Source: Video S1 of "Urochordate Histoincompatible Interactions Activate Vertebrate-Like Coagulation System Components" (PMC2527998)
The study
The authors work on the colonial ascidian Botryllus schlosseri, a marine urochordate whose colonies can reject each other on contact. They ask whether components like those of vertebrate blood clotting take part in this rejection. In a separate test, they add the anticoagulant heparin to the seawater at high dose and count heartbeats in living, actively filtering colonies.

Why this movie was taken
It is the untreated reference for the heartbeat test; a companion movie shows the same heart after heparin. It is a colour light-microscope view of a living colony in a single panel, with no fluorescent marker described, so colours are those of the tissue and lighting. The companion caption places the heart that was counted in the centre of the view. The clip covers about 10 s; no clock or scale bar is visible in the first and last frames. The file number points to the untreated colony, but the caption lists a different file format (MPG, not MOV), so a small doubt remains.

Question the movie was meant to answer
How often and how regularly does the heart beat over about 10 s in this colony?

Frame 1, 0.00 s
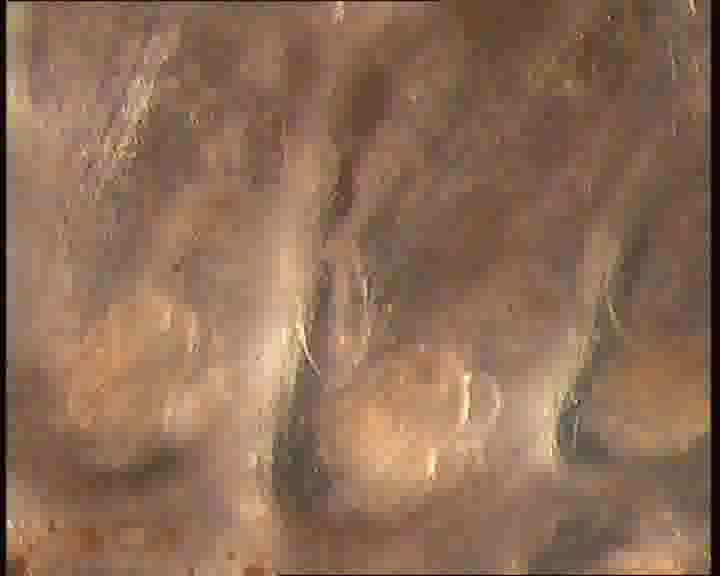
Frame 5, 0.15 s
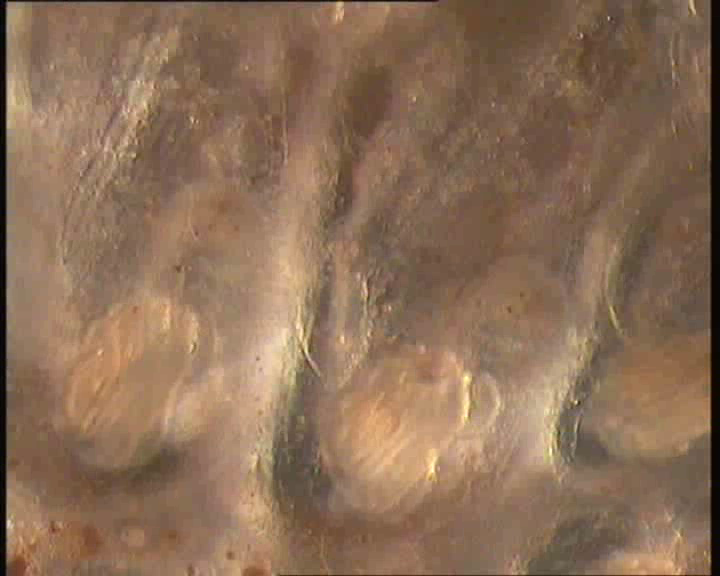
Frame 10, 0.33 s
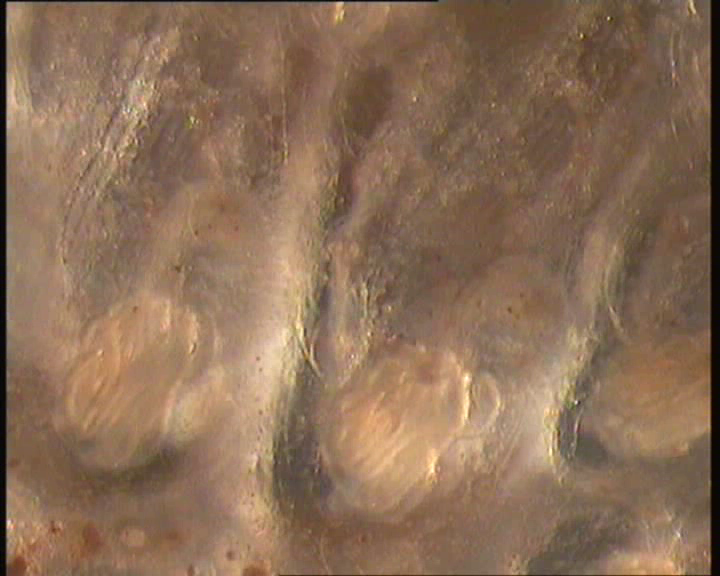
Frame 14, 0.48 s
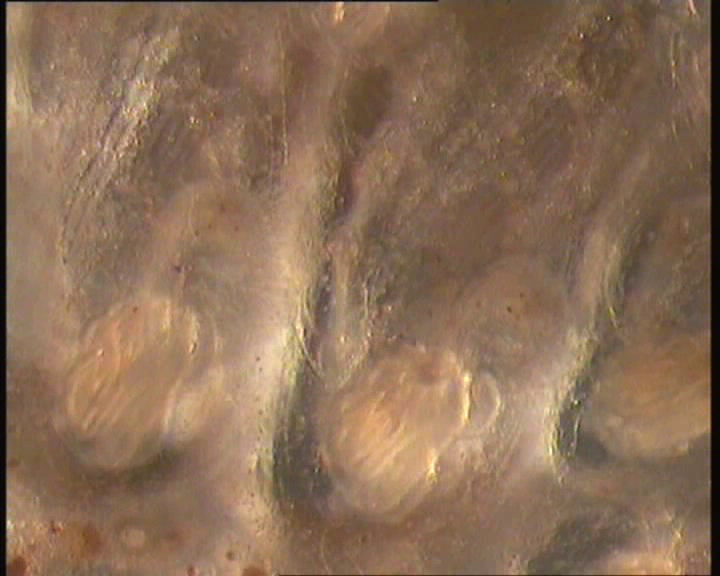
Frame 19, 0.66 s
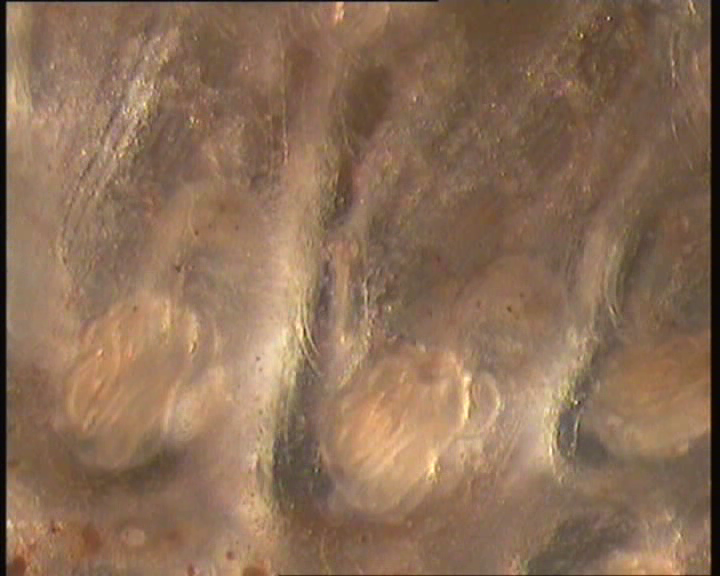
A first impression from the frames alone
Wave direction is confounded with the heparin comparison. Every wave in this clip runs toward the stomach, as the kymograph streaks show. The earlier summary notes that the same heart in the companion movie beats more slowly, about 1.1 s apart, with waves running away from the stomach. Tunicate hearts alternate direction and have a pacemaker region at each end. The two ends could have different natural rates, so part of the apparent slowing may come from comparing opposite pumping phases.

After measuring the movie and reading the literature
Pumping direction alone unlikely explains heparin slowing
The sea squirt heart counted before and after heparin was pumping in opposite directions in the two clips, but the one neighbouring heart that pumped the same way in both clips slowed about as much, so direction alone is unlikely to explain the slowing.

A tunicate heart is a tube that pumps by a travelling squeeze and from time to time reverses. The first reader noticed that the heart counted before heparin pumped toward the stomach, while in the companion clip it pumped away, and suspected that direction explained part of the slowing. The decisive test, untreated hearts filmed in both directions, cannot be made from these clips.

The observation holds. In the untreated clip the central heart beats every 17.9 frames, with 14 of 14 beat windows running toward the stomach. Under heparin the same heart gives eight beats, 8 of 8 running away from the stomach, 29 frames apart and then slower. The paper's text and Figure 5 report rates only.

The inference is weaker than it looked. Two neighbouring hearts are also in view. The right heart reversed as well, so it cannot help. The left heart did not: it runs toward the stomach in 14 of 14 untreated windows and in all 6 windows while it beats under heparin, yet its interval goes from 18.3 to about 30 frames. Within the heparin clip, rate does not follow direction: the left and central hearts pump in opposite directions at nearly the same early rate, and the central and right hearts pump in the same direction at different rates (29 and 22.7 frames). In Corella, another ascidian, the two directions differ by only a few percent.

The evidence against my reading is also clear. Only one of three hearts is matched for direction. It is the weakest signal, its intervals vary between measuring rows (one row reads 27, 27, 41), and it is running down toward a stop. Its slowing could thus be the end of a pumping phase instead of a drug effect.

That run-down is a second weakness in the movie's count of eight. The left heart lengthens its beats and is nearly still from about frame 195; the central heart goes from 29 to 35 frames and starts no new beat in the last 43, while the right heart beats steadily. A reversal pause and a heparin arrest look the same here because no restart is filmed.

What is seen: directions, rates, lengthening and stops in three hearts of one colony. What is untested: the cause, and any difference between the two pacemaker ends. That heparin is responsible rests on the paper's ten hearts and their recovery after washing, not on this pair of clips. The finding is a fair design criticism, partly answered by the neighbouring hearts, and of modest interest.

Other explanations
1. Different natural rates at the two ends explain most of the slowing: about 8%. For: 2 of 3 hearts reversed and slowed. Against: the left heart did not reverse, and rate does not follow direction within S2. A smaller share is not excluded.
2. Run-down at the end of a pumping phase: 2 of 3 hearts in S2 lengthen their intervals (centre 29 to 35; left about 30 to 45) and then start no further beat. As the main cause about 12%; as a contributor to the count of eight about 40%. Against as main cause: both were already slow in the first beats, and the right heart is slow (22.7 against 17.5) without running down. That tunicate hearts slow before reversal is from memory and was not found in the papers read.
3. Heparin-induced irregularity or arrest: the paper says rates at times became irregular. Not separable from 2, since no restart is filmed.
4. Reversed playback, flipped image or frozen file: excluded. One S2 heart runs down while two run up, landmarks keep their orientation, and the right heart beats while the left lies still.
5. Temperature, handling or time: not testable from the clips (remaining about 8% with unknown causes).

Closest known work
Nearest: PMC5160921 (opened), Corella inflata: periodic reversal, rates listed by direction (visceral 0.75, 0.66, 0.70 Hz; branchial 0.69, 0.67, 0.67). Differs: solitary species, no heparin.
PMC2753633 (opened): Botryllus heart contraction is reversible and lies between endostyle and stomach; electrical coordination of hearts between zooids proposed. No rates, no drug.
PMC5023151 (opened): Ciona review, contraction direction can be reversed. PMC9720745 (opened): no heart direction in the passages read. PMC2527998, the source (opened): rate only.
Left as new: that this published heparin pair compares opposite pumping directions, and that neighbouring hearts in the same clips partly control for it. Classic heart-physiology papers outside the open set were not reached.

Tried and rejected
Frequency-wavenumber direction fractions were ambiguous: S1 right 0.51, and S2 left 0.67 with 0.70 in its control band; replaced by strip lags and per-beat stacking. The strip lags also held minority votes against: S1 left 3 of 26 up, S2 left 2 of 42 up (4 of 42 in the early part). Peak picking on the S2 left heart gave uneven intervals and false late peaks at frames 201-233. Motion energy did not show the central stop (3.57 at the end against 3.65 at the start), as drifting blood cells keep it high; it did fall for the left heart, 2.0 to 1.2, near tissue level. Stacking still favours 'down' weakly in the left heart after frame 195 (0.46, 0.31), so a slow final wave is not excluded. The lower-right heart was clipped and not used. The search limit was reached.

